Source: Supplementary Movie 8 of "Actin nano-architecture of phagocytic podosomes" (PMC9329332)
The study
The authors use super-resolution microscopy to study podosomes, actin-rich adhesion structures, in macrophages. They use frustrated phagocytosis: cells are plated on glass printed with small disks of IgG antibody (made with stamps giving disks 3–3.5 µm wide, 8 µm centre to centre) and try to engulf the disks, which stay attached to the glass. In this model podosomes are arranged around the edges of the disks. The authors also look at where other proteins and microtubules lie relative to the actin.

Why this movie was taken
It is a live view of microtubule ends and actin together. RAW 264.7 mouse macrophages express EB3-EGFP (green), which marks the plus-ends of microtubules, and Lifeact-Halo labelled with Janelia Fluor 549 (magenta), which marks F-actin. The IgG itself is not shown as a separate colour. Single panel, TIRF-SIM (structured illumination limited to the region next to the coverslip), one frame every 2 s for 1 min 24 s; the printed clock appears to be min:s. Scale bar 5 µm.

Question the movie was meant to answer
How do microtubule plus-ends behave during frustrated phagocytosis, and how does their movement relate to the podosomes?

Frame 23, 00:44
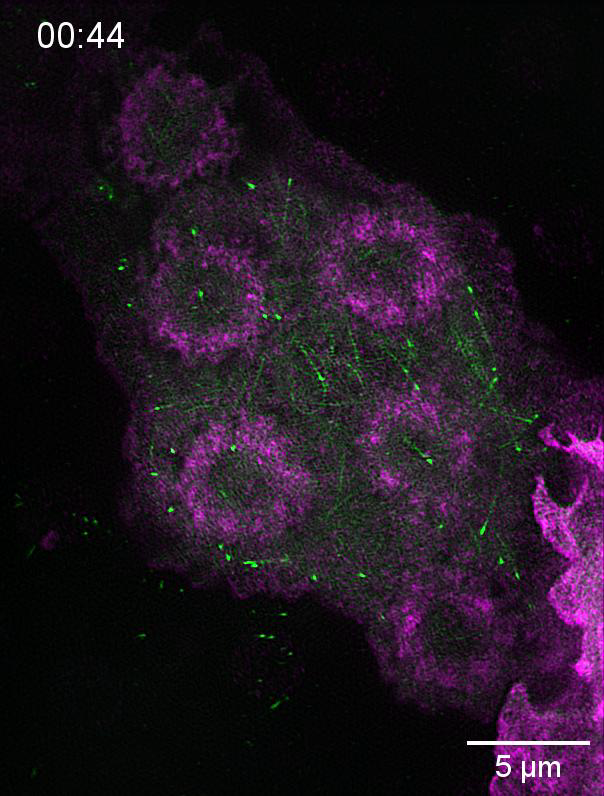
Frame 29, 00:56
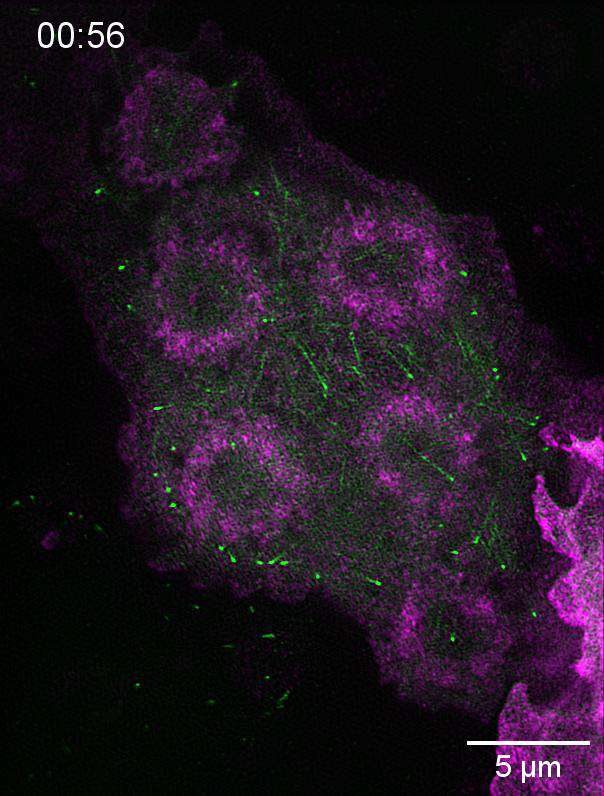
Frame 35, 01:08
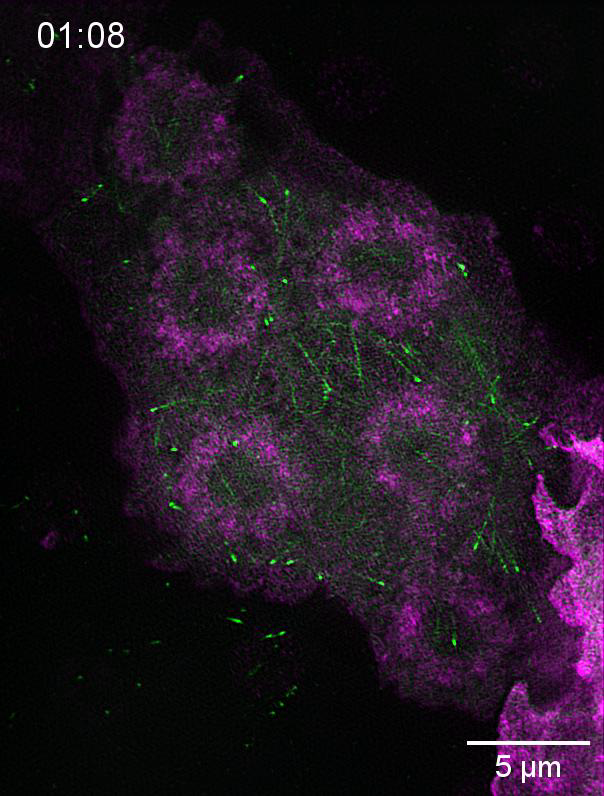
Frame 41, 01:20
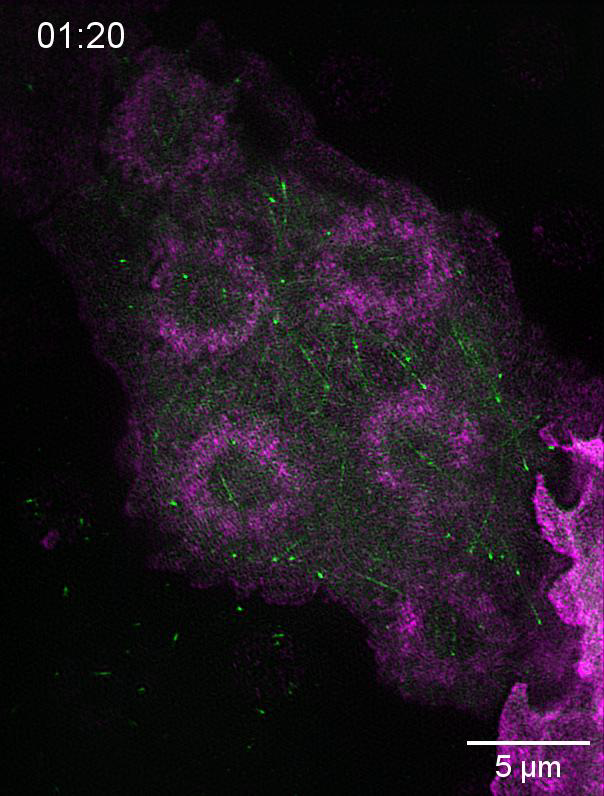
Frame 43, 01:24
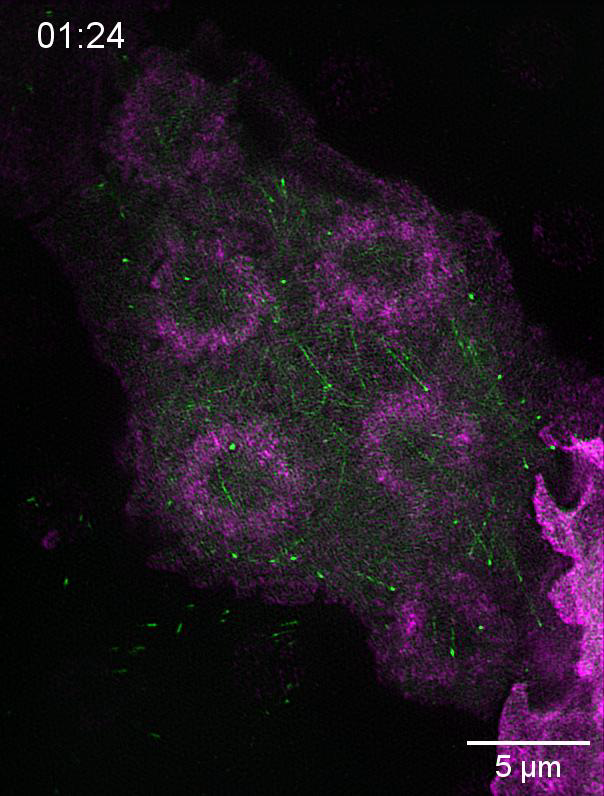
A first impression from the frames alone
An EB3 cap stays parked at a podosome inner edge for about 46 s. Seen: a compact EB3 spot appears by 00:38 and recurs with flicker at almost the same place until 01:24, brightening again by 01:22 after dimming. Established: EB binding normally decays within seconds once growth stops, and a blocked plus-end tends towards catastrophe. Inference: the end may keep adding tubulin slowly against actin, be stabilised by a CLASP-like factor at the podosome, or be renewed by repeated rescue. A succession of different microtubules visiting one site is also possible and equally interesting, because it would make the site a preferred target.

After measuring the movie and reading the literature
One microtubule tip parked beside a podosome
In one macrophage trying to swallow printed antibody disks, one spot of the microtubule-tip protein EB3 stayed for about 46 seconds just inside one of six podosome rings, but two equally compact spots near the cell edge stayed as long, so the podosome is not shown to be what holds it.

Three tests are missing and cannot be run on this file: tubulin under the spot, sampling faster than 2 s, and a perturbation. Cause and one-polymer identity are therefore untested, and everything below rests on one cell.

A growing microtubule tip carries EB3 while it adds fresh tubulin, so a bright cap that does not move deserves checking. The reader's cap is real. In 1 of 6 rings a spot appears at frame 20 and is present in 23 of 24 frames to the end, at 7-24 times local noise; only frame 31 is at background. It scatters by less than 0.1 um, and drift, bleaching and repeated frames are excluded. It lies 0.33-0.41 um inside the actin peak. Brightness is clipped in several frames.

Is the podosome responsible? The evidence is mixed. Of 54 off-ring sites with long EB3 occupancy, 12 last as long, but most are streaks or creeping ends. Matched for compactness and stillness, 9 remain and 2 last as long or longer, both within 2 um of the cell edge. Deeper than 2 um, the longest matched off-ring site lasts 14 frames against 24 here. So long parking is not unique to the ring, yet this is the only long, still cap deep in the cell. Across all six rings, inner flanks hold 2 long-occupancy sites where off-ring density predicts 7.0 (P = 0.03, streaks included); compact sites are too few to rank.

Best explanation, inferred: a captured plus-end growing very slowly or in tiny cycles, by machinery also active at the cell edge (about 55%). Captured ends with long dwell are known in myoblasts, talin-linked complexes slow EB3-marked ends, and a CLASP fragment sustains near-stalled, EB3-positive tips for up to about a minute in vitro. Full pauses by KIF21B lose EB3, favouring slow renewal. The inner talin peak lies at a similar distance from the podosome, but talin was not imaged. Podosome- or disk-specific holding remains at about 25%, a succession of ends at about 15%.

An apparent link between the spot's flicker and a filament in the disk vanished in frame-to-frame changes (rho -0.05), so flicker is unexplained.

Movie 7 shows one lattice end held at an inner podosome edge for about 30 s, polarity unknown. The source reports microtubules moving within rings and unable to escape; no parked cap was found in what I read. What is new is one instance, of a known kind.

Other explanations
1) Podosome- or disk-specific capture or block: about 25%. For: the only long compact site in the cell interior; the authors' confinement claim; 1 held lattice end in Movie 7. Against: 1 of 6 rings has a site this long; inner-flank sites of 10 or more frames are fewer than off-ring density predicts (2 v 7.0 expected, Poisson P = 0.03), though that comparison mixes in streaks; for compact sites it is 1 in 30 um2 against 7 in 109 um2 near the edge and 2 in 124 um2 deeper off-ring, too few to rank.
2) Succession of microtubules at one site: about 15%. For: weak spots nearby at frames 12 and 17, gap at frame 31. Against: one missing frame only, return within about 1 px, no approaching comet in the frames viewed. 2 s sampling cannot exclude it.
3) Non-microtubule EB3 body: about 5%. For: no lattice seen under it, EB3 is added exogenously. Against: radially elongated in frames 21-22.
Noise, drift, bleaching, repeats: under 1%.
Not exclusive with these: flicker from movement in the evanescent field. The raw correlation with a filament in the same disk (rho 0.45-0.46, p 0.02) failed its controls: detrended rho 0.36, p 0.08; frame-to-frame changes rho -0.05, p 0.84. Cause of flicker unknown.

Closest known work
Nearest: PMC1971230 (opened by passages): in control myoblasts, ends reaching the cortex stop and stay captured for an extended time with very short growth and shrink phases; EB3 loss cuts dwell 3-fold. Same: long cortical dwell involving EB3. Differs: tubulin label, myoblast edge, no podosome.
PMC4995097 (passages): KANK1-talin recruits CLASP/KIF21A/LL5beta complexes; EB3-marked ends grow almost 2.5 times slower at the HeLa margin; it cites LL5beta, CLASPs and ELKS at podosomes. Differs: focal adhesions, slowing rather than a fixed cap.
PMC6035287 (passages): CLASP2 opposes barrier-induced catastrophe; a TOG2 construct gives pauses or very slow growth up to about 60 s with weak EB3 at the tip. Differs: in vitro.
PMC5383399 (passages): KIF21B pauses lose EB3, which speaks against a true full pause here.
PMC9329332 (source, opened): confinement, not parking.
Left as new: one EB3 cap dwelling 46 s at the inner edge of a phagocytic podosome ring.

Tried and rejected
Drift, bleaching, repeated frames rejected. My first comparison, that 12 of 54 off-ring sites dwell as long, was too generous: it counted fibre-like streaks and moving ends; with matched compactness and stillness it is 2 of 9, both near the cell edge. Shared flicker with the disk filament: did not survive detrending or differencing; margin spots did not co-vary positively. Podosome enrichment: not found, and underpowered once limited to compact sites. Actin under the spot (80.8 before, 71.6 after) not interpreted because the magenta channel also falls. Literature searches found no match among open-access titles and abstracts.

